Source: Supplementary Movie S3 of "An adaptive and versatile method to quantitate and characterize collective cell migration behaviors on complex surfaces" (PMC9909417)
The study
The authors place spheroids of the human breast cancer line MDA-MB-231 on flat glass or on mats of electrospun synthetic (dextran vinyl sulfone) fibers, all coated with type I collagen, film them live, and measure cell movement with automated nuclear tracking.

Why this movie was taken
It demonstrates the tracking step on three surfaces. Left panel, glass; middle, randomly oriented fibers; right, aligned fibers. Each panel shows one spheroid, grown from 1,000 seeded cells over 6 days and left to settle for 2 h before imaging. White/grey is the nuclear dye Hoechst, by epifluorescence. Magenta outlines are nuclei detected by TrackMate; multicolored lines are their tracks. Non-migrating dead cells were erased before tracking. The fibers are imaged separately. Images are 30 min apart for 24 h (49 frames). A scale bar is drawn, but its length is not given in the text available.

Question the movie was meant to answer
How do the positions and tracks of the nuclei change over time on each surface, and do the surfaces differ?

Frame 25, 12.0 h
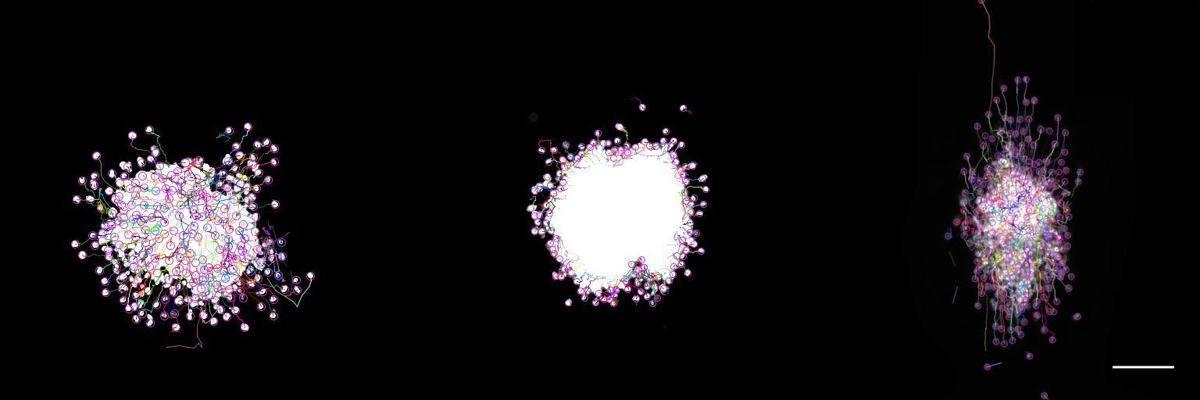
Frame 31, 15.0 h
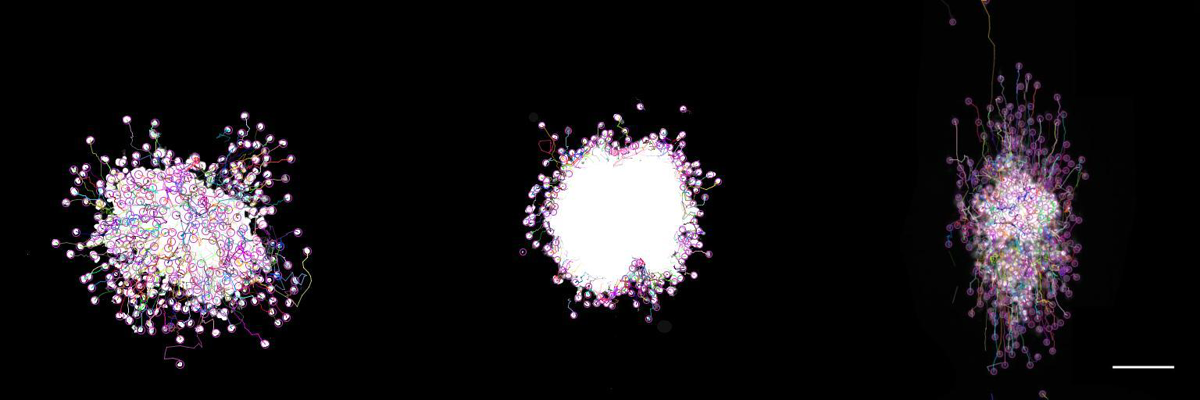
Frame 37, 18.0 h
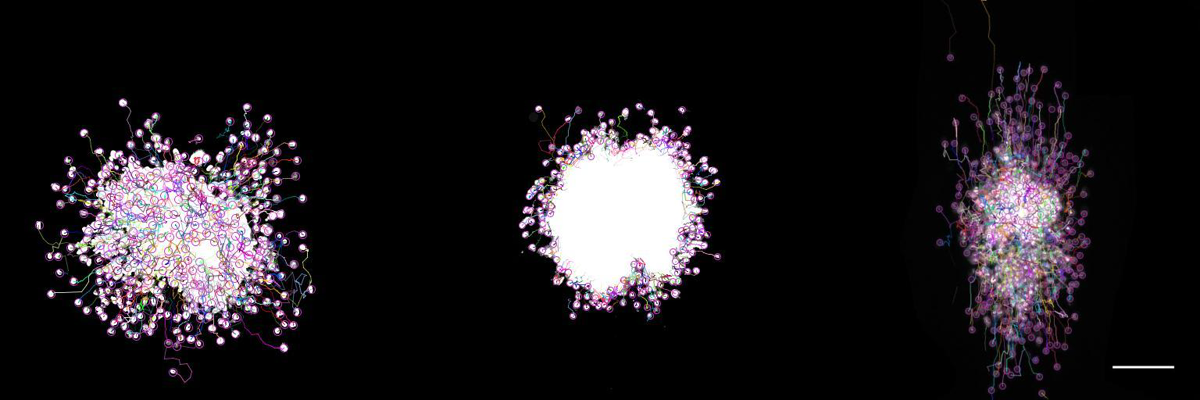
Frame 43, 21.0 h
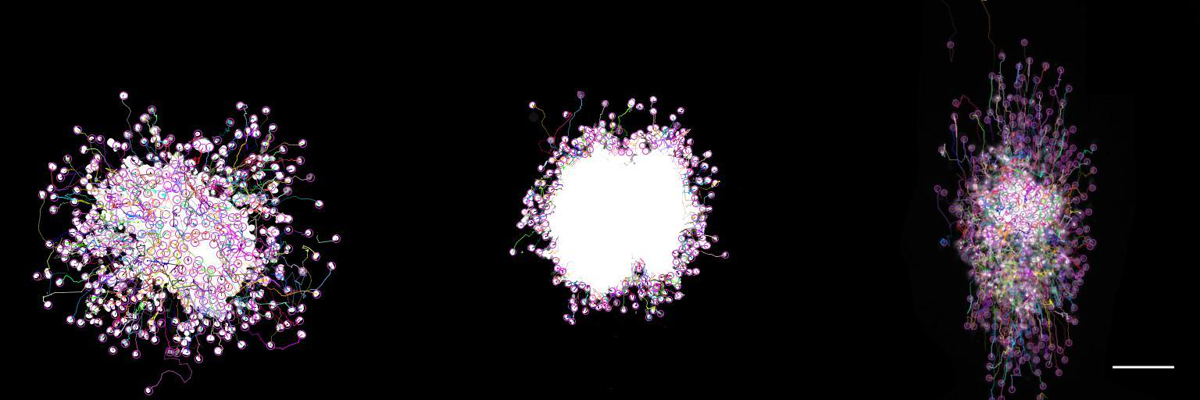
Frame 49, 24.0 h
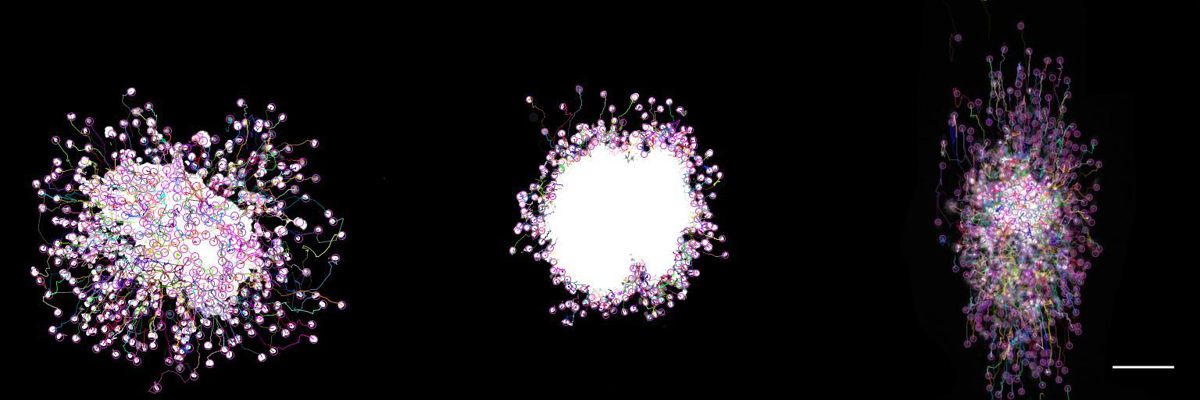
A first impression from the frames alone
An incoming cell reverses about when it draws level with the outgrowing front. Seen: from about 13 h the nucleus glides inward against the outgrowth. It stops near 18.5 h, roughly level along the axis with the foremost spheroid nuclei, then backs out along nearly the same line until about 22.5 h. Other spheroid nuclei lie further inward on about the same line late in the movie. Known: confined cells can reverse spontaneously or by contact inhibition of locomotion, and cells on fibers can be much longer than their nuclei, so two cells could touch while their nuclei remain far apart. Inference: a head-on meeting on shared fibers may have triggered the reversal, which would make it an encounter response rather than a random polarity swap.

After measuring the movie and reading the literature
Incoming cell turns back without visible contact
One breast cancer cell gliding toward a spheroid on aligned fibers stopped and backed away, and the matching phase movie, sampled every 30 minutes, shows no visible contact with the nearest outgoing cell, whose tip came no closer than about 40 µm.

On the aligned-fiber mat one labelled nucleus enters from the top edge at about 13 h and glides toward the spheroid. This is confirmed. Video2 is the phase and Hoechst recording of the same spheroid; coordinates match at 7 of 7 frames. The nucleus travels 184 µm inward in 5 h, pauses from 18.5 to 19.5 h, then backs out 90 µm by 22.5 h. The phase body makes the same turn and the background does not shift.

What could not be tested comes first. The 10 min phase series and a membrane label are unavailable, so contact that is brief or thinner than the 2.2 µm pixels remains possible. My comparison of reversal rates with and without a cell ahead is uninformative: two of its three isolated partner-free reversers are the focal cell and its partner. Without them the counts are 1 of 16 against 2 of 26. This is one event, and its cause is untested.

"Level with the front" holds only along the fiber axis: the foremost nuclei are 160-310 µm to the side, and none is closer than 125 µm around the stop.

The first reader proposed that long bodies might still touch. After subtracting the static fibers, both cells and their thin processes stand out. One outgoing cell does point a process toward the intruder. Tips are about 59 µm apart at 18.0 h, 53 at 18.5 h, 42 at 19.0 h and 48 at 19.5 h. At the closest frame they are level but 42 µm apart sideways. No bridge is visible in any of the 4 frames. An upper-right protrusion is present by 18.0-18.5 h, before the closest approach, and the body later moves that way; that it drove the turn is inference.

Turning without a visible partner does happen here: the one isolated cell I tracked slid inward about 53 µm, then went out about 119 µm.

Two facts speak against a purely spontaneous turn. The reversal coincides with the tips drawing level, and the outgoing cell's nucleus fell back about 33 µm between 19 and 20 h. On the other side, that cell had stalled from about 17 h, and when it later extended to within about 47 µm, nearly in line, the intruder did not retreat.

The paper neither discusses nor plots reversals or encounters. Collision-induced reversal on lines is well known (PMC3773336). Verdict: a real reversal in one cell, ordinary in kind; a contact trigger is not supported, and a contact-free interaction is neither shown nor excluded.

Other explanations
1. Contact inhibition through unseen or brief contact (about 13%). For: the partner's nucleus fell back (y 145 to 160, frames 39-41) as the incoming cell left. Against: 42 µm gap at closest; processes 1-2 px wide are visible after fiber subtraction, so a thick bridge should show; the partner's tip was still extended (y=110) at 19.5 h; the partner had already stalled from about 17 h (y 141-146, frames 35-39), before closest approach. At 22.5-23 h its new tip, nearly in line, came to 58 and 47 µm and the incoming cell did not back off further. Not excluded: filopodia below 2.2 µm/px, contact shorter than 30 min.
2. Non-contact interaction, such as a fiber-borne pull or soluble cue (about 15%). For: near-simultaneous retreat, tips level at the turn. Against: one event; the later approach to 47 µm gave no retreat. Fiber displacement not measured.
3. Tracking, drift or edited-frame artefact (under 3%): raw nucleus and phase body both reverse on a stable background.
4. Returning leader that left the top at 12 h: unlikely; that track leaves at main x about 985 against 942, and a nucleus is still seen at the top edge there while this one enters.
The remaining few percent is other causes, e.g. substrate features at fiber crossings.

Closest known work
Nearest opened: PMC3773336 (passages), a 1D collision assay in neural crest cells: head-on collisions are followed by 180° repolarization, and it warns that velocity changes occur by chance and must be tied to collisions. Same: near-linear reversal. Differs: no collision seen here, cancer cell, crossing fiber mat. What is left as new: one example of two nearby cells retreating with tips about 42 µm apart, cause unknown.
PMC5997297 (opened, passages): MDA-MB-231 persistence under contact guidance depends on cell-cycle phase; no encounter in the passages read.
PMC5161303 (abstract only): modelled collision outcomes on stripes (reverse, stick, walk past).
PMC11699613 (abstract opening only): MDA-MB-231 on aligned collagen-coated electrospun fibers; no collisions mentioned there.
PMC10797481 (abstract only): mechanical communication between endothelial cells through synthetic electrospun fibers; a lead for rival 2.
Searches for collision work on suspended nanofibers and for metastatic cells on confined lines did not return the papers I recalled.

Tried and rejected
Partner-versus-no-partner reversal test: on re-reading, 2 of the 3 isolated 'nobody ahead' reversers are the focal cell (track from frame 34) and its partner (track from frame 26), so the test is dropped as evidence. Other cells of that table: inward, 1 of 4 tracks with nobody ahead (the focal cell) and 7 of 79 with somebody; outward, 2 of 21 (one is the partner) and 5 of 143. The corridor (45 µm half-width, 130 µm ahead) was arbitrary and did not require head-on motion. Drift and duplicate-frame checks negative. Focus changes alter the phase background, so the background used best-matching frames; frames 36 and 47 stay noisy. Automated masks missed thin tips, so gaps were hand-read; both are given. The cell-body script failed after the isolated cell, so a second isolated cell was not measured.

